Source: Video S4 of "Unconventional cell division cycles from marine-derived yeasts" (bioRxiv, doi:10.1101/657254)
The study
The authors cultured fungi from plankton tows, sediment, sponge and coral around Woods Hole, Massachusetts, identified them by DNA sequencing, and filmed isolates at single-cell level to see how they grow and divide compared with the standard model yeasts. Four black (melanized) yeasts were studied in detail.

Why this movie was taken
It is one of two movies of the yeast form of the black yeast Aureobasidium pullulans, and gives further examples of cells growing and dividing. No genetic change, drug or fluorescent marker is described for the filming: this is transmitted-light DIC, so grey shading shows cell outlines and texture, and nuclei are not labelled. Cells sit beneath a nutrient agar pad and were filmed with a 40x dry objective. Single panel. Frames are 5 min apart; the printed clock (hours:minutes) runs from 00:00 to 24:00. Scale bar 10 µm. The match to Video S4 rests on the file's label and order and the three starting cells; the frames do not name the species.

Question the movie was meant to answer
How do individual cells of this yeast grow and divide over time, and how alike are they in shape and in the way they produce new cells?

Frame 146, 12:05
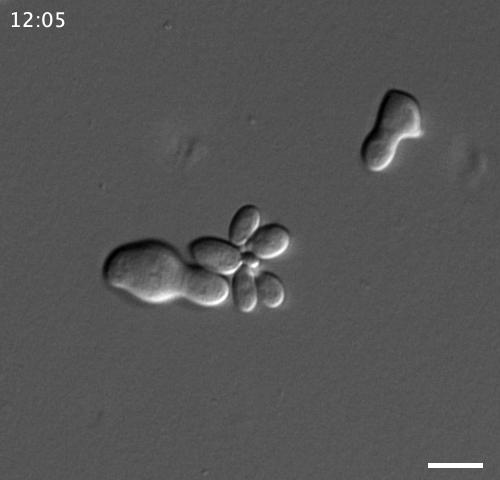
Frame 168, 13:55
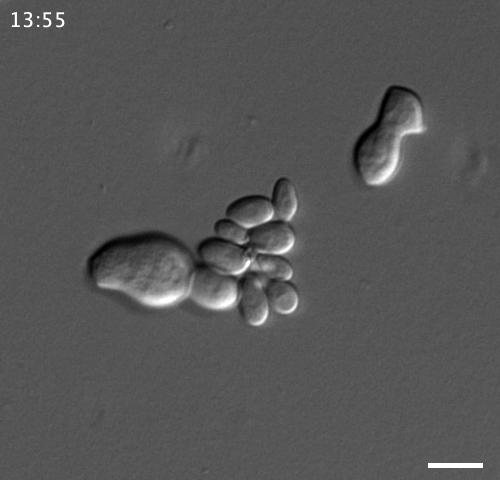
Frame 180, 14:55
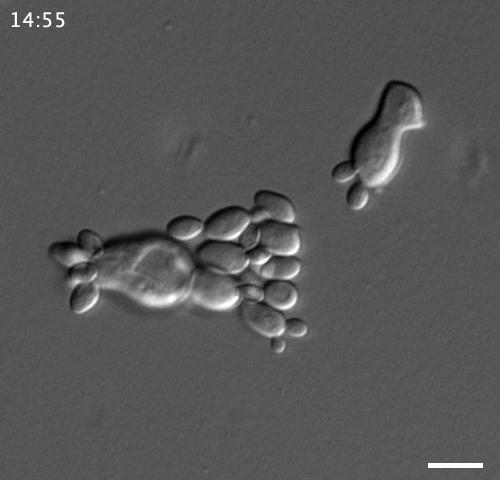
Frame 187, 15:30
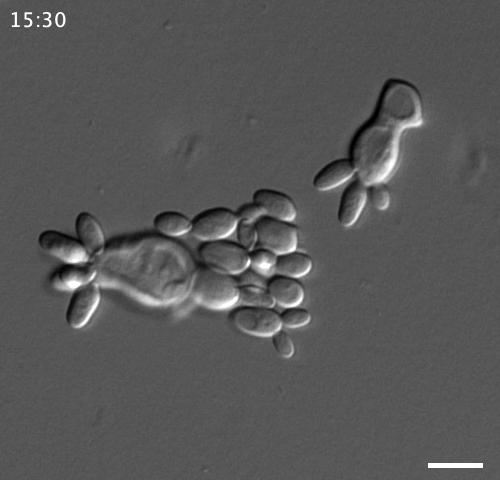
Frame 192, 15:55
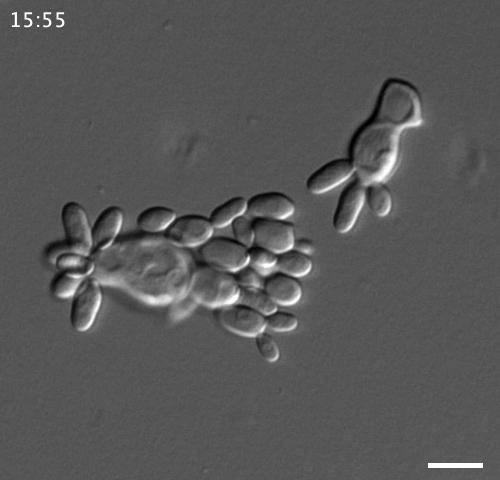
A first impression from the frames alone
Cells of different size, age and lineage start budding within about 30 minutes. Seen: the tapered mother shows a fresh knob by 13:55. The giant lobe buds from about 14:05, its original half and a lower daughter by about 14:15-14:20, and the lone founder's tip is pointed at 14:20 with buds about 14:25. The lone founder began its lobe about three hours after the giant one and was not touching the colony. Inference: a size or age timer in each cell would not predict this alignment. A shared cue (oxygen, nutrients, temperature, or a diffusible signal) could trigger waiting cells together. Coincidence among five or six cells is the main alternative, and the tapered mother was roughly due anyway.

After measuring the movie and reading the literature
Yeast cells budded together, perhaps by chance
In one colony of a black yeast, six of eleven cells began new buds within about 35 to 45 minutes, but they belong to only three founder families, so kinship and coincidence cannot be told apart from a shared trigger.

What cannot be done comes first: no second field covers this time, no temperature or oxygen was logged, and scoring was done once by eye. Cause is therefore untested.

The burst itself is real. Of eleven cells recognised at 13:55, six started a bud between then and about 14:30-14:40: the tapered mother, the giant lobe, a lower daughter, the giant's original half, the separate lone founder and an upper daughter. The last is the least certain. Five did not, although two of these are older than the daughters that did. Two of the five budded later, at about 15:35 and 16:15. Background light and texture show no step at that time, while the same test finds brightness steps elsewhere. Whole-frame change did rise slightly at frames 166-171, most likely because cells were shifting.

Six cells are not six independent witnesses. The tapered mother had started rounds at frames 90, 118 and 144, so frame 168 was its next turn, and the upper and lower daughters are its offspring. The giant lobe and its original half were one cell until a wall appeared about two hours earlier. That leaves three founder clans, and one informative pair: the giant and the lone founder, whose lobes began about three hours apart (frames 92 and 127) but which budded about 20 minutes apart.

Is that more than chance? Sliding the clans against each other gives six starts in 40 minutes in 1-9% of trials. At the wider shifts this speaks against coincidence. But the window was chosen after the burst was seen. A 60-minute window gives 4-37%, and allowing three window lengths gives 50-70%, a harsh correction because the shortest window carries little information. The pair alone agrees this well in 10-31% of draws.

A trigger acting on all cells is hard to fit with five of eleven staying unbudded. A trigger acting only on swollen, waiting cells remains possible. Neither swollen founder stopped growing beforehand, and they differed in size.

The other movie of this species ends at 14:00. Its first budding, near 07:45, resembles this field's, but its later rounds do not match.

Figure 5 and the text measure cycle length and buds per mother, never timing between cells. The nearest paper I opened describes many buds within one mother; others describe even sibling bud growth, daily colony rhythms and metabolic coupling in dense baker's yeast. What is left as new is a single burst across three clans. I lean to kinship plus coincidence, about 65%, without having shown it.

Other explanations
1) Shared change in the pad (oxygen, nutrients, temperature), about 22%. For: the unconnected lone founder joins in; low P at wide shifts; first budding of S4's mother, the giant's lobe and S3's mother all near 07:25-07:50 hint that medium history can align cells (inference). Against: 5 of 11 cells, two of them older than responding daughters, did not bud; no joint growth change; no optical step. No temperature or oxygen record exists. 2) Diffusible signal between cells, about 6%. For: the lone founder is not touching. Against: touching neighbours did not bud. Untested. 3) Size threshold, about 6%, for the two swollen founders only. For: both were large before budding. Against: 221 versus 164 um2, and the comparison is lobe versus whole cell, so the true gap is larger. 4) Focus, light or splicing artefact, under 1%: buds persist and grow; patches are clean.

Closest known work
Nearest opened: PMC13131616 (keyword passages), A. pullulans making 2-20 buds in one cycle and mothers that enlarge through cycles without budding; same cell behaviour, but no synchrony between cells in the passages read. PMC12247967 (keyword passages): larger mothers make more buds and sibling buds grow alike, again within one mother. PMC5653790 (keyword passages): A. pullulans colony rings follow light cycles and free-run near 24.5 h; population timing, but daily; it cites synchronous division by light or temperature in S. japonicus (not found). PMC6303410 (keyword passages): baker's yeast metabolic cycles gate division, with excreted compounds thought to synchronise dense cultures. PMC11064661 could not be opened. Left as new: one aligned burst across three clans, unreplicated.

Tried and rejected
Brightness or focus step at the window: none. Shared growth arrest: none seen. Common size at budding: not supported. Field-wide 2 h rhythm: the tapered mother's f90, f118, f144, f168, the upper daughter's f147 and f175 and the giant's lobe at f92 fit; the lone founder's lobe (f127), buds at f188 and f196, and S3's later rounds (f123, f153) do not. Independent jitter of every cell (P 0.0085-0.085) was set aside because it breaks kinship; it favours a shared cue if kinship is ignored. Budding after about 20:55 was not scored because of crowding and lysis.

